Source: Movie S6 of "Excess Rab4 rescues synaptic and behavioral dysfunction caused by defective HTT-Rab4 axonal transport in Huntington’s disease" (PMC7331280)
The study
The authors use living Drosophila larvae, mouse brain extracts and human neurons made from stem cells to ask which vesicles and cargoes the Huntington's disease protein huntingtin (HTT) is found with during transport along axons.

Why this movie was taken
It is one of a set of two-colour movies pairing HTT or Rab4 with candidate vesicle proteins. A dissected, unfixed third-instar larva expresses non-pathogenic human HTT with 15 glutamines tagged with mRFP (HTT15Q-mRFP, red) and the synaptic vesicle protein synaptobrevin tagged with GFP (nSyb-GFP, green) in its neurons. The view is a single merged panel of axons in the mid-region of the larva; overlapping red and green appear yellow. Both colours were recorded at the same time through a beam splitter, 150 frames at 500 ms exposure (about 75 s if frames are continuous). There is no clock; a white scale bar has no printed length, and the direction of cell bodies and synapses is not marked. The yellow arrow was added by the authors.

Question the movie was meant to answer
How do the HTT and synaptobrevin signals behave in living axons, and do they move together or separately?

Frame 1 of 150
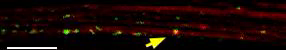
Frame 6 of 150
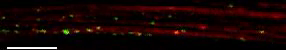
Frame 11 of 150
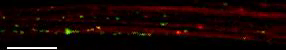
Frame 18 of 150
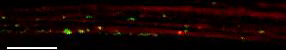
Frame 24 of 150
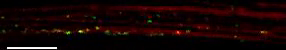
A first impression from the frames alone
HTT15Q spots make long runs with little or no detectable synaptobrevin. At least three HTT spots were followed for about two scale bars or more without a matching nSyb signal. One met an nSyb carrier head-on, looked mixed only during the overlap, and went on unchanged. HTT has no membrane anchor of its own, so it probably rides another membrane class or a motor-bound assembly. Both colours were recorded at once, so time lag does not explain the separation. nSyb below detection remains possible.

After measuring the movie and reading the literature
Moving huntingtin spots often lack synaptobrevin signal
In one movie of a living fly nerve, three huntingtin signals travel about two to three scale bars with almost no synaptic vesicle protein signal, but only one of the three places first named holds up fully, and the paper's own figure already marks such tracks.

What cannot be tested comes first. Only a compressed merged movie is available, so the smallest detectable amount of synaptobrevin is unknown, and no third marker shows what the red spots ride on. There is no second movie of this pair.

Within those limits the observation is partly right. Of seven red-looking tracks I chose, three run about two to three scale bars with almost no green: two fast spots in the mid-nerve (A1, A2) and one broad, slow signal (E). Their green-to-red ratio is 0.09 to 0.29, against 0.95 to 1.39 for seven synaptobrevin carriers. Choosing tracks by their red signal did not create this: following the synaptobrevin carriers by red or by green gives the same ratio, and a tracker told to seek green near A1, A2 and E finds very little. Red tracking along time-reversed paths yields far weaker signal.

Several results go against the claim. Of the three places first named, only the mid-nerve passes in full. The lowest-axon run is mixed with green in over a third of its frames. The high track is orange before it meets a synaptobrevin carrier and red only afterwards, for about one scale bar, so it did not go on "unchanged". Two others are short. A faint green signal above background remains in A1 and late A2. It is close to what red Rab4 tracks give in the authors' other movies (0.14 to 0.25), but a little true synaptobrevin is not excluded. In other HTT15Q movies a clear red-dominated run appears in one of three.

Yellow deserves more caution than red. In the Rab4/Rab3 movie, where the paper reports no co-migration, green tracks still carry about a third as much red, and simulated colour compression does the same to small spots.

The likely biology is ordinary: huntingtin attaches to several kinds of moving carrier, not all containing synaptobrevin. Seen is the lack of matching green on three tracks. That the carriers are another membrane class is inferred; axons with little synaptobrevin-GFP, or non-membrane assemblies, are untested alternatives.

The paper already plots this. Figure 2a marks huntingtin tracks that stay red in the merge, apparently from this movie by eye, and reports 14% association. Figures 3 and S4 show huntingtin alone and do not bear on it. Of the other papers opened, PMC3610688 comes closest: it infers further huntingtin cargo beyond BDNF vesicles. What remains new is only the measurement.

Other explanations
1. nSyb present but below detection (about 17%). For: compressed 8-bit merge; faint green in A1 and A2; C has an intermediate ratio. Against: G/R at or near the floor of red Rab4 tracks (0.14-0.25), and four or more times lower than nSyb carriers of mostly comparable red contrast. Low nSyb is not excluded.
2. Axons expressing little nSyb-GFP (about 8%). For: expression may differ between axons; E lies in a strongly red axon. Against: A1 and C share rows with nSyb carriers, though several axons may lie in one row. Not tested.
3. Soluble HTT waves or a motor-bound non-membrane assembly (about 3%; likeliest for E and G). Not tested.
4. Encoding or stitching artefact (about 2% overall, much likelier for B). Against: chroma simulation, reversed-path null and channel-swapped tracking.
The reverse artefact matters more: green Rab3 tracks in S10, where the paper reports no co-migration, carry R/G 0.34-0.38, so yellow here is weak evidence for sharing.

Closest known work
PMC7331280 (source, opened): nearest. Same genotype; plots and arrows HTT tracks without nSyb and gives partial association. What is left as new: only numerical G/R values with an encoding floor; no new biology.
PMC3610688 (opened, passages): fly HTT fragment moves fast both ways in rat axons; 69% of BDNF vesicles carry it and HTT peaks outnumber BDNF vesicles, from which other cargo is inferred. Differs in marker, cell type and fragment.
PMC10365837 (opened, passages): HTT recruits KIF1A to VAMP2 vesicles in mouse axons and lists several HTT cargoes. Tests the positive association, not HTT-only runs.
Source ref 77 (HTT co-migrates with several Rabs): not found in the searchable set, known only from the source text.

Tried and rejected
Frame-wide counting of spots by colour angle: rejected, since about half of spots come out yellow even in S10, where no co-migration is reported. A2 before frame 28: tracker on a green carrier. Green-seeking tracker for D: wandered off the spot (R 2), so uninformative. B as a clean case: rejected, as above. Y4 as a control: in the first tracking it was lost mid-run; its ratio (1.39) agrees with the others but only 55% of frames show green. Micrometres: not given, because the bar is unlabelled. Fig. 2a could only be matched by eye, since the image is not in the sandbox.

